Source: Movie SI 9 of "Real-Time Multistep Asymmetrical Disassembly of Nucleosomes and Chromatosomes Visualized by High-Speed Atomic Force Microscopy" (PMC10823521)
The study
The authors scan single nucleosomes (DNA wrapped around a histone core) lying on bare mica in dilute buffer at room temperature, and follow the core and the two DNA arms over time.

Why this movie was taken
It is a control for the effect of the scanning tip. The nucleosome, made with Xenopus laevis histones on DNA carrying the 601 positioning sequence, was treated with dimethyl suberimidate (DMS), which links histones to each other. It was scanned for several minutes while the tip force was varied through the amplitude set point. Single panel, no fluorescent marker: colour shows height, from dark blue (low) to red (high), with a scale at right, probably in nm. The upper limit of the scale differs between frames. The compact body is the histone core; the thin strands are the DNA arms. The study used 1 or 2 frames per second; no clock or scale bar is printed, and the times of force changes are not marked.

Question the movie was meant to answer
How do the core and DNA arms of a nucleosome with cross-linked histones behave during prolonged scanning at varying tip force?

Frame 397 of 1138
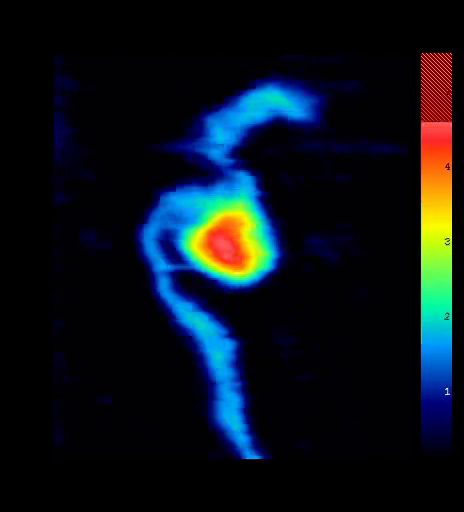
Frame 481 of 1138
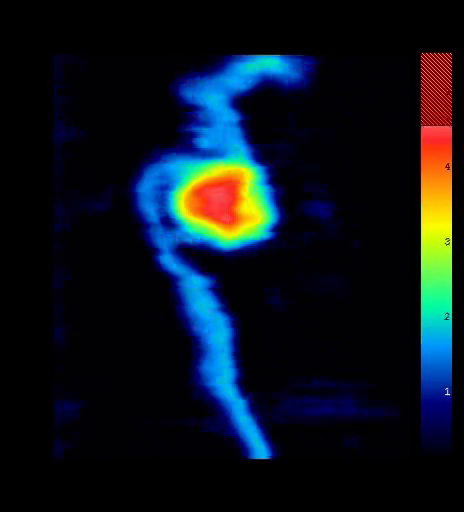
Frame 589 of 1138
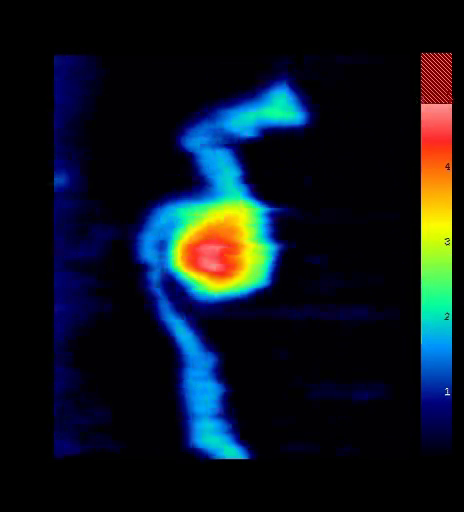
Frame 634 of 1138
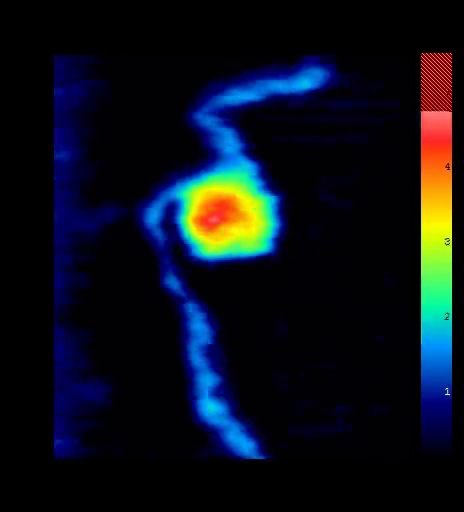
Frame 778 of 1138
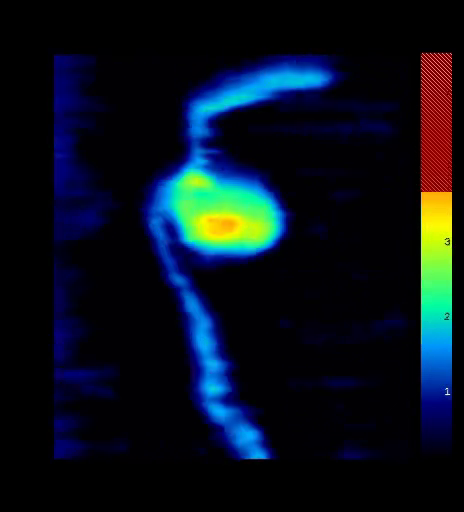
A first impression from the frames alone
The short arm is sharply bent when the core is compact and relaxed when it is lobed, while its outer part stays put. Seen: in compact scans (589, 634, 748, 970, 976, 1000) the short arm makes a sharp Z-like bend just before the core. In most sampled lobed scans (650, 683, 715, 845, 910) it runs into the core as a smoother hook. From 634 to 650 to 748 the bend and outer arm keep nearly the same place in the field, while the exit on the core jumps sideways and back. The kink first develops around 397, before the first lobed spell at 429-457. Inference: mica pins the outer arm, so the compact pose holds bent DNA between pin and core, and the flip to the lobed pose relaxes it. The surface-tethered arm would then act as a spring that biases the core's pose, so switching need not be purely an internal histone change or purely tip force. The notes link exit position to core height but not to the arm's bending.

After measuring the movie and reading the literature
Nucleosome's short DNA arm bends with core shape
In one cross-linked nucleosome, at all five changes between a tall round core and a low lobed core the root of the short DNA arm jumped 5-11 nm sideways and the arm bent or straightened to match, but whether the bent arm drives the change is untested.

The cause is untested: this is one molecule with five state changes, no force record and no matching particle with a free arm.

What is seen. A nucleosome with DMS-linked histones was scanned for about 9.5 minutes. Its core switches between a tall compact and a lower lobed form, as the paper reports. Tracing the short arm gives a median bend of 82, 78 and 63 degrees in the three compact spells between frames 600 and 1005, and 46, 55 and 44 in the lobed or mixed spells. At 5 of 5 changes the inner arm moves 22-45 px, about 5-11 nm, and the bend changes in the expected direction, though only 3 of 5 exceed 3 baseline SD and one is within noise. The free end and core right edge stay within 2 SD at 5 of 5; the arm's corner shifts at 2 of 5 and drifts 4-7 nm over minutes. Arm contour stays within 2 nm at 4 of 5 changes and rises 4.2 nm at the other. The plainest reading is that the arm root jumps between two places on a core that does not travel, and a slow-moving arm bends to fit.

The link is not one-to-one. In the first 200 s the core is compact with a moderate 52 degree bend, and after frame 1000 bend and core height are unrelated.

Is the arm a spring? Bend rose before the change in 2 of 3 compact spells, and an elastic estimate gives a few more kT in compact spells. Against it, the third spell shows no rise, the core twice returned to compact and reloaded the arm, and bend adds almost nothing about core height once root position is known (0.07). The arm's contour grew about 5 nm before the first change, which could be slack fed from the core, but the image of the strands broadened over the same period, so I hold this at 40%. A histone rearrangement, a small roll or an unmarked force change could equally move the root. Force events marked in Fig SI 10 miss all five changes.

Four other movies have mobile arms and cannot test this; in the formaldehyde movie the core elongates with free arms.

The nearest work I opened is the source paper. Its Fig SI 10A shows these shapes and plots only volume; the measured bend and root jump are what is added. The practical value is a caution that arm attachment to the surface can accompany, and possibly bias, apparent core states in HS-AFM.

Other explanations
1. Arm spring biases core pose (first reader). For: bend rose before the change in 2 of 3 compact spells (450-640, +0.37 deg/s; 725-764, +0.88), and an elastic estimate (P=50 nm, 2D, absolute values uncertain) gives about 15, 13.5 and 9 kT in compact spells against 6-6.6 in lobed ones. Against: no build-up in the third spell (937-1003, -0.12, CI spans 0); core height was already drifting down in 500-640 (rho -0.34); the core returned to compact and reloaded the arm 2 of 2 times (724, 932); 0.07 partial correlation; early compact period had about 7 kT, close to lobed values, without switching. About 20% as contributing bias, under 5% as sole driver.
2. Tip force. For: force was varied and the full record is not published. Fig SI 10 marks two force events (about 251 and 416 s) and a lift (about 420 s); none falls at the five changes, allowing for a roughly 10 s mismatch between the lift arrow and the movie's field jump at frames 823-825. Arm height does not follow core height (rho -0.01). About 25% as trigger.
3. Histone/dimer rearrangement or small core roll moves the root; arm follows. Fits the height loss of about 1 nm with a still right edge. Not directly tested. About 50% as driver.
4. The lobe is short arm crossing the long-arm loop (two 1.6 nm strands give about 3 nm). Untested. About 35%; compatible with 3.
5. Drift, tracing or display artefact for the bend difference itself: shift is 4.6-9.6 baseline SD and visible in raw frames; colour-height scale fixed. Under 5%.

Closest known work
PMC10823521 (source, opened): nearest. Same particle and same reversible lobed transitions; also links short-arm angle to dimer loss in other particles. New here: only the measured bend, arm-root jump and contour for this one particle.
PMC10511241 (opened, keyword passages): HS-AFM of nucleosome motion on mica, excludes particles stuck to mica and varies adhesion; no arm bend or core pose.
Not opened, abstracts only: PMC8062685 (simulated octamer-DNA coupling), PMC4417179 (reversible gaping by FRET), PMC4623960 (tetrasome handedness flipping). Seven searches of the open PMC subset; absence of a match is weak evidence.

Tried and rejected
- First tracing cut corners and hid the bend; replaced by ridge-filter tracing, checked by overlay.
- Unconstrained corner choice sometimes picked the core entry; constrained.
- Whole-movie and 1-396 Spearman values were nan and are not used.
- Long-arm x as sole drift reference rejected: it shifts relative to core and tip after about 560.
- Broadening as cause of contour growth: NOT rejected; widths rose in the growth period, then fell back while contour stayed long.
- Order of arm and core at a change: unresolved at 1 s sampling.
- Within-scan hopping score did not separate lobed from early compact frames.
- First drift script failed, rerun.

